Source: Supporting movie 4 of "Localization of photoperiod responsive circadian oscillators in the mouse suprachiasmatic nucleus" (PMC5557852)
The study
The SCN is the brain's circadian pacemaker. The authors house adult mice in long days (18 h light, 6 h dark) or short days (6 h light, 18 h dark) for 3-5 weeks, then culture horizontal SCN slices 100 µm thick, which keep front and back of the SCN connected, and image clock-gene reporters in them.

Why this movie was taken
It is one of four example recordings (two reporters, two day lengths). This slice comes from a short-day mouse carrying PER2::LUC, a luciferase reporter of PER2 protein. Brighter grey means more bioluminescence. It is a single view with left and right SCN side by side; the top is posterior and the bottom anterior. Images are 1 h apart over days 1, 2 and 3 in culture, and the printed number runs from 0 to 71. The clock time of frame 0 is not given. Scale bar 300 µm; an unlabelled grey scale is at the right edge.

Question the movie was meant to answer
How does PER2::LUC bioluminescence behave over three days in a slice from a short-day mouse, and is it the same in all parts of the SCN?

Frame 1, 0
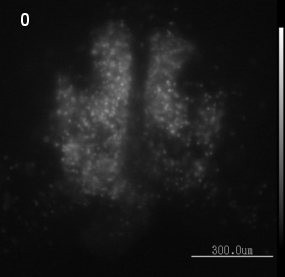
The paired suprachiasmatic nuclei sit on either side of the dark midline, probably the third ventricle, and each holds thousands of small neurons that are individually clocks. In each cell, CLOCK and BMAL1 drive *Per* and *Cry* transcription; PER and CRY proteins accumulate, enter the nucleus, repress their own genes and are degraded, closing a loop of about 24 h. Because luciferase is fused to PER2, light output follows the abundance of the protein, which is known to lag its transcription by several hours. Neuropeptides such as VIP, along with synaptic signals, couple the cells. In other work, PER2::LUC cells are more tightly phased after short days and more scattered after long days, notably within the anterior SCN (PMC5179103). This horizontal slice keeps front and back connected, so it can test whether short-day regions peak together.

At hour 0 the cells hold a moderate amount of PER2, seen as many cell-sized points across both nuclei. PER2 is highest in the middle of each nucleus, especially beside the midline; the posterior ends hold only a little more than half as much. The left anterior SCN also glows, while the right anterior SCN is sparse and dim. That asymmetry may reflect phase, slightly tilted sectioning or fewer healthy cells. One frame cannot show whether PER2 is rising or falling; the coming hours should separate these possibilities.

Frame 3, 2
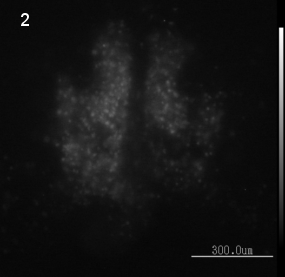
The SCN cells are now on the falling limb of their PER2 cycle: PER2::LUC drops in both nuclei at hour 1 and further at hour 2, in the same cell-sized points, so existing cells are losing protein rather than moving or dropping out. Degradation must be outpacing synthesis. From other work, PER and CRY have by this stage shut down *Per2* transcription, while CK1 phosphorylation marks PER2 for β-TrCP-dependent ubiquitination and the proteasome.

The decline is not quite even. The posterior ends of both nuclei lose PER2 most clearly, whereas the middle cells beside the midline keep more, so the posterior cells are probably slightly ahead in phase. A slice settling into fresh luciferin medium could also dim overall, but would not easily explain this regional difference. The sparse right anterior SCN dims too rather than rising, which makes opposite phase unlikely and favours fewer reporting cells or tilted sectioning.

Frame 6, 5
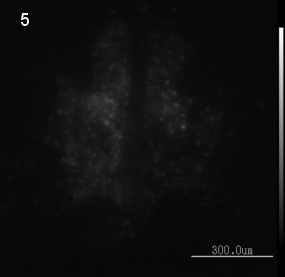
The SCN cells keep clearing PER2 towards the trough of their cycle: PER2::LUC falls steadily through hours 3, 4 and 5 in both nuclei, with no region clearly turning upward. Because PER2 is short-lived, levels can drop this fast once its synthesis is repressed. Losing PER and CRY should eventually free CLOCK and BMAL1 to start the next round.

The regional delay is now clearer. The posterior ends are nearly empty and the lateral cells have faded, while a central patch in each nucleus still holds PER2. On the left, the strip of cells lining the midline was nearly as bright as this patch at hour 2 but is now dimmer, so a higher starting level alone does not explain what remains. The late cells therefore lie mostly slightly away from the midline. They probably run later in phase, although slower PER2 degradation is possible. One cell at the lateral edge of the right patch goes the other way: it gains PER2 from about hour 3 while its neighbours empty. It must still be making protein when they have stopped, so synchrony is imperfect even locally.

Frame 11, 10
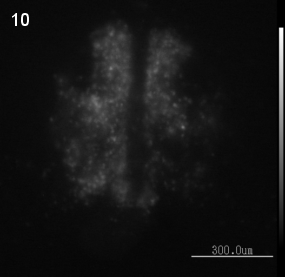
The SCN cells have passed their PER2 trough and begun a new cycle. PER2::LUC is lowest at about hours 6-7, then climbs, fastest between hours 8 and 10. The rise argues that the earlier fall was a clock phase rather than a failing slice. Relief of repression has probably let CLOCK and BMAL1 restart *Per2* transcription some hours earlier, with protein now accumulating.

The posterior cells, which emptied first, now gain most for their level, about fivefold by hour 10, strengthening the case that they run ahead in phase. They are not alone: the left anterior margin turns upward even sooner, by hour 6, and cells at the anterior midline follow, so the lead is not a simple posterior-to-anterior gradient. The central patches turn within about an hour of the posterior ends but start from a higher floor and only about double. So far this looks more like a shallow rhythm, as from cells mixed in phase or a high PER2 baseline, than a uniform delay. Most of the right anterior SCN stays sparse, still favouring few reporting cells.

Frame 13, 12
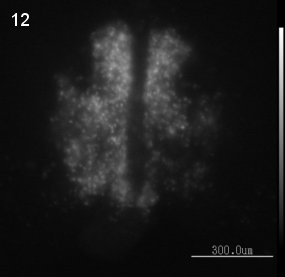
Cells throughout both nuclei are now accumulating PER2 together, with synthesis outpacing degradation. PER2::LUC climbs at hours 11 and 12 in the posterior SCN, along the midline and in the left anterior SCN. Even the sparse cells on the right side brighten in step, which supports few reporting cells there rather than opposite phase. Such a shared rise is what coupled neurons would produce, probably through VIP and synaptic signalling, although cells aligned before slicing would look similar for a cycle.

The steepest gain is in the posterior half, particularly beside the midline, where cells now match or exceed the left central patch. That patch gains more modestly, reversing the ranking at hour 5 as a phase difference predicts; a persistently higher PER2 baseline alone would not reverse it, but a smaller rhythm amplitude could. At the edge of the right patch, the cell that filled while its neighbours emptied has levelled off, so it stops standing out as they rise; it is probably out of phase with them. A second spot at the patch's anterior tip now begins to brighten. No region has clearly peaked yet.

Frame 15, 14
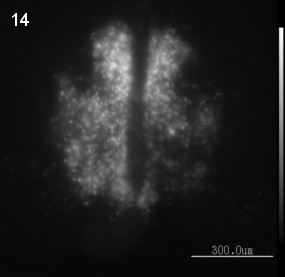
The SCN cells are still on the rising limb of their PER2 cycle, so translation of *Per2* mRNA continues to outpace degradation. PER2::LUC climbs at hour 13 and again at hour 14 in both nuclei. From other work, PER2 bound to CRY is better protected from degradation, and the complexes begin repressing *Per2* while protein still rises from existing mRNA; that step cannot be seen here.

The posterior cells and the columns beside the midline gain most, by nearly half in two hours, and the columns now clearly hold more PER2 than the left central patch. That patch is rising as well, by about a third, but its surroundings fill in faster, so it no longer stands out. Its cells could be slightly late, mixed in phase or weaker in rhythm; their own peak time should help decide. In the right patch, the spot at the anterior tip brightens steeply while the cell that was bright through the trough loses contrast, consistent with local phase differences. The left anterior SCN and sparse right lateral cells rise too, so most regions remain in step, and none has clearly peaked.

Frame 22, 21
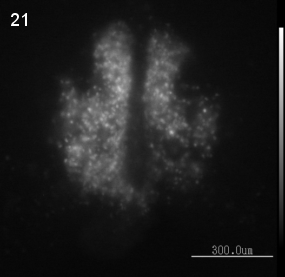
The SCN has passed its PER2 peak, at about hours 16-17 for the tissue as a whole, and degradation again outpaces synthesis. PER and CRY have probably already repressed *Per2* transcription, so the remaining mRNA no longer replaces the protein being lost.

The turnover is staggered but by little. The posterior ends of both nuclei and the anterior midline clusters crest first, at about 15.5 h, the columns beside the midline at about 16, the central patches at about 17 and the right lateral cells nearer 18. By hour 21 the highest PER2 in each column lies nearer the middle of the SCN, and the small right anterior midline cluster has lost more than half its PER2. The left central patch has lost only about a sixth and begins to catch up with its surroundings; its slightly late crest fits a delay of one to two hours behind the posterior ends, added to a shallower rhythm.

Several right lateral cells keep brightening after the posterior peak, one conspicuously until hours 20-21. The sparse right side rose with the rest but turns later, so some of its cells are delayed by several hours. Short-day synchrony here is therefore broad rather than exact, with early cells at both the posterior end and the anterior midline.

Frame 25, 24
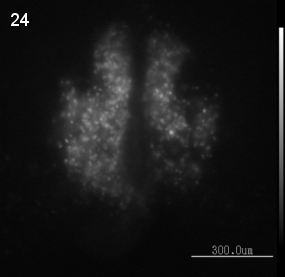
The SCN cells are clearing PER2 for a second time, with little new protein replacing what is degraded. PER2::LUC falls each hour from 21 to 24 in the posterior ends of both nuclei, along the midline strips and at the anterior margin, the same areas that left the peak early. The fall therefore spreads inward from the posterior, medial and anterior edges, rather than as a single posterior-to-anterior wave.

By hour 24 the posterior ends keep about a third of their peak PER2 and the central patches nearly three quarters, leaving PER2 concentrated there as on the first falling limb. Recurrence of this pattern argues against a one-off effect of slicing or fresh medium and for a stable phase order, although a weaker rhythm in these cells could still contribute. A spot at the anterior tip of the right patch, not the cell that stood out at hour 5, stays bright while its neighbours dim, so it probably runs later. The delayed right lateral cells have stopped brightening and the most conspicuous one has lost about a fifth of its light, so they too are past their peak, only a few hours behind the rest.

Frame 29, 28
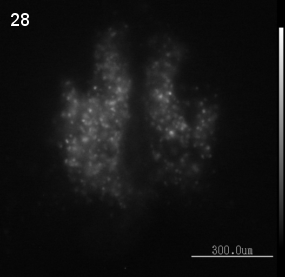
The SCN cells are now deep in their second clearance of PER2, with degradation still outpacing synthesis and no large region yet turning upward. PER2::LUC drops hour by hour from 24 to 28, most steeply in the posterior ends, which become dim and grainy, and along the midline strips. The central patches lose less and again hold most of the remaining PER2. The distribution resembles hours 4-5, so the phase order has been kept through a full cycle in culture. That is what coupling between the neurons would maintain, although cells with similar periods could also hold it this long. The level differs, however: the tissue still holds more than twice the PER2 of the first trough, mainly in central and lateral cells, so these are no longer emptying together or as completely.

Against this fall, a few single cells gain PER2: one on the lateral edge of the right column brightens by about hours 25-26 and stays bright, and one in the left lateral notch brightens by hours 26-27. They probably run several hours late. The spot at the anterior tip of the right patch dims by about a sixth, less than the surrounding patch.

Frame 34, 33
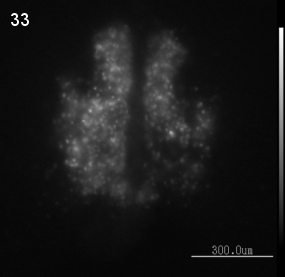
The SCN cells have passed their second PER2 trough and started a second recorded round of accumulation, so *Per2* repression has probably lifted again a few hours earlier. PER2::LUC bottoms out at about hour 29, then rises through hours 31-33. The previous trough was at hours 6-7, giving a cycle of roughly 23 h and showing that the slice sustains the rhythm without the animal's light cycle. The trough is much shallower than the first: the tissue keeps about two and a half times as much PER2, most of the excess in central and lateral cells. Cells mixed in phase within those areas, or weaker repression in each, would both leave such a floor.

The same early groups lead: the posterior ends refill most strongly, and the anterior midline cells, including the small right cluster, reappear by hours 31-32, with the left anterior margin. Meanwhile, two bright cells in the middle of the right column and some right lateral cells are still losing PER2. Rising and falling cells therefore coexist, which supports a real phase delay in at least some of them; a weaker rhythm alone would not make them fall while neighbours rise. The spot at the anterior tip of the right patch turned with the tissue at about hour 29 and rises only gently.

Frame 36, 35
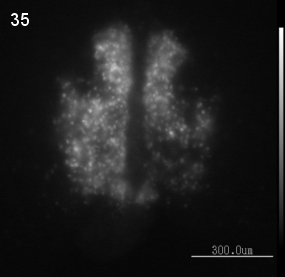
Cells across both nuclei are now building up PER2 together, with synthesis outpacing degradation in what is the second rise recorded in this slice. PER2::LUC climbs through hours 34 and 35, most strongly in the posterior ends and the columns beside the midline, which now match or exceed the left central patch. That patch rises too, by about a quarter since hour 33, but the column and posterior end beside it gain nearly half. The same reversal came at about hours 10-12, so the regional order has recurred roughly a day later, as expected if coupling holds the cells' relative phases, though similar intrinsic periods could also do this.

The anterior midline cells rise early again: the small right cluster becomes clearly more distinct, with its left counterpart, so posterior and anterior groups share the lead. In the right patch, the spot at the anterior tip pauses between hours 33 and 35 while a lateral neighbour brightens. Since that spot rose steeply from hours 11 to 14, it is plainly rhythmic, and the pause probably reflects a slightly later phase or two cells overlapping there.

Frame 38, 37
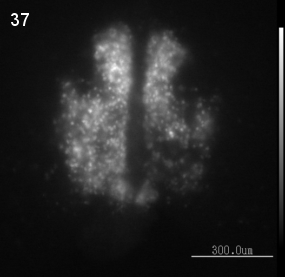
The SCN cells are still on the rising limb of their PER2 cycle, with translation of *Per2* mRNA outpacing protein degradation. PER2::LUC climbs at hours 36 and 37, most steeply in the columns beside the midline. The left column now clearly exceeds the left central patch, which gains more modestly. This matches the pattern at hours 13-14, so the phase order is still holding about a day later. If the cycle remains near 23 h, the tissue should peak at about hours 38-40; no large region has clearly turned yet.

The paired anterior midline clusters gain by about 30%, as much for their level as the posterior ends, so the two early groups are still filling together. The sparse right anterior and lateral cells rise too, by about a fifth, so the right side again fills with the rest. The spot at the anterior tip of the right patch has resumed its rise, gaining about a quarter since hour 35, which fits a cell following the daily cycle with a short lag rather than one lacking rhythm.

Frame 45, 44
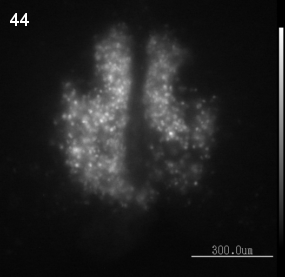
The SCN cells have passed their second recorded PER2 peak, and degradation now outpaces synthesis in the early groups, presumably because PER and CRY have again repressed *Per2*. PER2::LUC crests in the posterior ends at about hours 38-39 and in the columns beside the midline at about hour 39.5, then falls through hour 44. The column crest came at about hour 16 in the previous cycle, so the period is a little over 23 h.

The posterior ends fade first, leaving the highest PER2 in each column nearer the middle of the SCN, and the paired anterior midline clusters dim with them from about hour 40. The right patch and the sparse right anterior cells crest only at about hours 41-42, some three hours after the posterior ends. A few left lateral cells and many right anterior cells, one conspicuously, still gain PER2 between hours 40 and 44, while a short row of left central cells holds level against fading neighbours and so stands out. These gains show that the central and lateral SCN contains genuinely late cells, so weak rhythm alone cannot explain its steady glow. The spot at the anterior tip of the right patch peaks with that patch at about hours 40-41 and is starting to dim.

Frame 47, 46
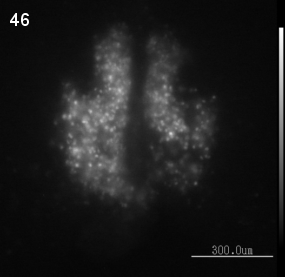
The SCN cells are moving further down their PER2 falling limb, and the loss is spreading from the early groups into neighbouring tissue as degradation outpaces dwindling synthesis. PER2::LUC drops at hours 45 and 46 in the posterior ends, along the strips lining the midline and at the anterior midline, where the small right cluster has lost more than half its peak PER2, as it had at about hour 21. The right posterior end is emptier than the left, although it crested at nearly the same time, so its cells probably make less PER2 or clear it more completely rather than running ahead.

The row of left central cells that stood out by hour 44 is now dimming, so these cells are late by only a few hours rather than out of phase by half a cycle. The anterior end of the right patch and many left and right lateral cells hold their PER2 better, so they probably lag too. This repeats the edge-to-centre clearance of hours 21-24, as a stable phase order predicts. The spot at the anterior tip of the right patch is now dimming at about the same rate as the patch around it.

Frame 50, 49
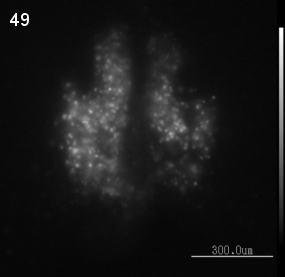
PER2 clearance continues across the SCN, with degradation still exceeding synthesis in most cells as their *Per2* mRNA presumably runs down. PER2::LUC falls hour by hour from 46 to 49, most steeply in the posterior ends, the strips lining the midline and the anterior midline. The right posterior end is now nearly empty, while the left keeps scattered cells, so the left-right difference persists. The fading of the diffuse glow between cells leaves late individuals more distinct.

The left central patch, many lateral cells on both sides and the anterior part of the right patch lose least, repeating the distribution of about hours 24-25. The phase order has therefore survived two falling limbs a day apart, as coupled cells would maintain it, though matched periods could also do so.

The spot at the anterior tip of the right patch keeps dimming, losing a fifth of its light since hour 46, so it follows the daily cycle with a short lag. A neighbour on the patch's lateral edge is still gaining and crests only at about hour 49, some eight to ten hours after the tissue. Cells that are hours apart in phase can therefore sit side by side.

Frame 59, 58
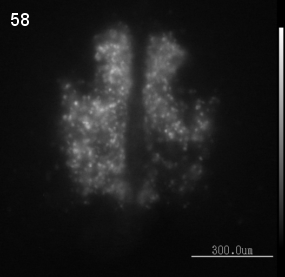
The SCN cells have passed their third recorded PER2 trough and started the third recorded rise, so repression of *Per2* has probably lifted some hours earlier. PER2::LUC is lowest at about hours 52-53, then climbs through hour 58. Earlier troughs came at hours 6-7 and about 29, so the period remains about 23 h. The troughs are getting shallower, however: the tissue now keeps nearly three times the PER2 of the first one. The posterior ends still empty deeply, while central and lateral cells keep much more, so clearance is incomplete or less synchronous there.

The same groups lead: both posterior ends refill fastest, including the nearly empty right one, and the small right anterior midline cluster reappears by hours 55-56. The right posterior end can therefore still make PER2, so its emptiness reflected a deep trough rather than cell loss. A row of cells where the left column meets the central patch also brightens early, showing that the centre is not uniformly late. A few bright cells in the left column and most bright cells in the right patch dim while posterior cells begin to rise, again indicating a real delay. This recurring order fits stable coupling, though matched periods remain possible.

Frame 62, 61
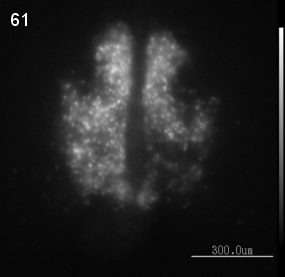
Cells in both nuclei are building up PER2 for the third time in culture, with synthesis outpacing degradation. PER2::LUC climbs each hour from 58 to 61, most in the posterior columns, where the cells nearer the middle of the SCN now join the posterior ends. The left column matches or exceeds most of the central patch, the same reversal as at about hours 12 and 35, so the regional order has now recurred over three cycles. The paired anterior midline clusters also gain, again sharing the early phase. If the period holds near 23 h, the crest should come at about hours 62-63.

A conspicuous left lateral cell loses PER2 each hour after a peak at hour 58, while tissue around it rises. It is probably finishing the previous cycle, many hours late: short-day synchrony binds most cells but leaves some outliers. The right lateral cells as a group rise only slightly, a much weaker swing than on day 1, perhaps because they are no longer in step with one another. The spot at the anterior tip of the right patch rises with the patch.

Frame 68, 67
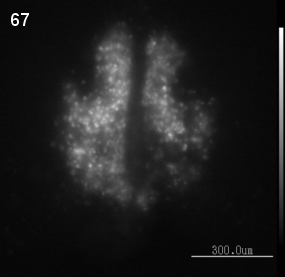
The SCN cells have passed their third recorded PER2 peak, with degradation now outpacing synthesis in the early groups, presumably after renewed repression of *Per2*. PER2::LUC crests in the posterior ends at about hours 61-62 and in the columns beside the midline at 62-63, then falls through hour 67. With column crests at about 16 and 39-40, this keeps the period near 23 h.

The posterior ends lose PER2 first, and the paired anterior midline clusters and left midline strip follow. The right posterior end fades a little faster than the left, although it crested no earlier. The left central patch holds its level and again exceeds the column behind it. The right patch crests only at about hour 65, some three hours after the columns; it trailed them by one hour on day 1 and about two on day 2, so it is slipping later rather than keeping a fixed lag. At the lateral edge of the right column, some cells brighten or hold while posterior neighbours fade, one conspicuously by hours 66-67, so they are truly delayed.

The order of turnover recurs a third time, as stable coupling or matched periods would allow, but the drift in the right patch suggests that its cells are less tightly bound.

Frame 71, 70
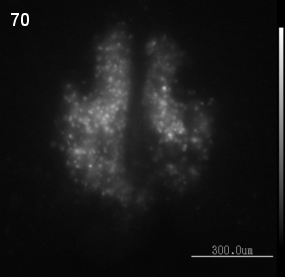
The SCN cells are clearing PER2 on the third falling limb since the first trough, as degradation removes protein that dwindling *Per2* mRNA presumably no longer replaces. PER2::LUC drops each hour from 67 to 70, most steeply in the posterior ends, with the right again emptier than the left, and along the strips lining the midline. The right anterior midline cluster has lost about two thirds of its peak PER2; it was likewise well into decline at about hours 21 and 46, so these cells return to a similar phase roughly daily.

The central patches lose less, and PER2 is again concentrated there and in the anterior part of the right column. The conspicuous cell on that column's lateral edge stays bright while its surroundings fade, and one right anterior cell becomes more distinct, as late cells would. Such outliers persist into day 3, so coupling, if it is what holds the order, limits their phase differences without erasing them. The spot at the anterior tip of the right patch holds its level, as does much of that patch, which fits the growing delay there.

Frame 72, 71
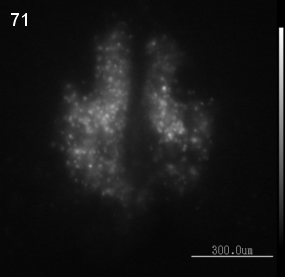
The SCN cells lose a little more PER2 in the final hour, with degradation still ahead of synthesis and no region turning upward. PER2::LUC dims slightly along both columns and the midline strips, while the central patches, the anterior part of the right column and its bright lateral-edge cell hold better. The slice therefore ends on a falling limb, as it did at about hours 23-24 and 47.

Over three days, this short-day SCN kept a PER2 rhythm of about 23 h, with most regions rising and falling broadly together but not identically. The posterior ends and anterior midline cells lead, while many central and some lateral cells lag by a few hours. The recurring order is probably maintained by coupling, though similar cell periods could preserve it this long. The rhythm also weakened: each trough left more PER2 behind, and the rise from trough to crest shrank by nearly half between days 1 and 3, most in the lateral cells. Their clocks may be drifting apart, which would flatten the summed signal, or each may swing less.

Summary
Each SCN neuron runs a feedback clock: CLOCK and BMAL1 drive *Per* and *Cry*, whose proteins repress their own genes and are then degraded. PER2::LUC reports the resulting rise and fall of PER2 protein; transcription and coupling are inferred, not seen. The slice started on a falling limb. For the tissue as a whole PER2 reached troughs at about hours 6, 29 and 52-53, and crests at about 16, 40 and 63, giving a period near 23 h without the animal's light cycle. Most regions rose and fell broadly together, but in a repeating order. The posterior ends and anterior midline clusters filled and emptied early, while many central and some lateral cells lagged by one to a few hours and held most of the remaining PER2 on each falling limb. The rhythm weakened: the second and third troughs kept two and a half to three times the PER2 of the first, and the rise from trough to crest shrank by nearly half, most in lateral cells. Intercellular coupling probably maintains the order, although similar cell periods could preserve much of it for three days.

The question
PER2::LUC oscillated for three days in this short-day slice, but not identically everywhere. Synchrony was broad rather than exact: local crest times had a standard deviation of about 0.9 h on day 1, 1.2 h on day 2 and 1.5 h on day 3. Posterior ends crested first, about one hour before the tissue as a whole; the right patch trailed the tissue by one hour on day 1 and by more than two on day 3. At hours 49 and 71 the posterior ends had lost about two thirds to three quarters of their crest PER2, while the central patches kept about two thirds or more. The left central patch rose and fell with the rest, but less steeply. The companion long-day PER2::LUC slice shows a wider spread, about 2.0-2.4 h, which agrees with reports of greater dispersal after long days (PMC5179103). With one slice per day length, this is an example rather than proof.

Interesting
The anterior midline clusters share the early phase of the posterior ends, so phase does not run simply from back to front. In rat horizontal slices, the caudal tip and a narrow medial strip form a short-period, phase-leading region, and the rostral and lateral SCN runs later (PMC9578605); the clusters might be the front end of such a strip. In mouse PER2::LUC slices, phase did not follow AVP or VIP content (PMC3017566). I am fairly sure of the timing, not of the identity; cell-by-cell phase maps and cuts separating front from back would test it.

Single late cells sit among earlier neighbours. One at the edge of the right patch filled while the tissue emptied at hours 3-6; another there crested at about hour 49, and a cell at the lateral edge of the right column was still bright at hour 71. They may be weakly coupled or have longer periods. I am moderately sure, since focus and overlapping cells affect single points; longer tracking with VIP signalling or synaptic firing blocked would help.

Scattered reporting cells outside the SCN dim and return with the SCN, but fewer return each day, and almost none is seen at hour 71, at a roughly similar phase to hour 0. Their clocks may damp or drift without SCN-like coupling, or the cells may die or slip out of focus. I am unsure; longer tracking, a viability dye and a forskolin pulse or medium change to restart rhythms could separate these.

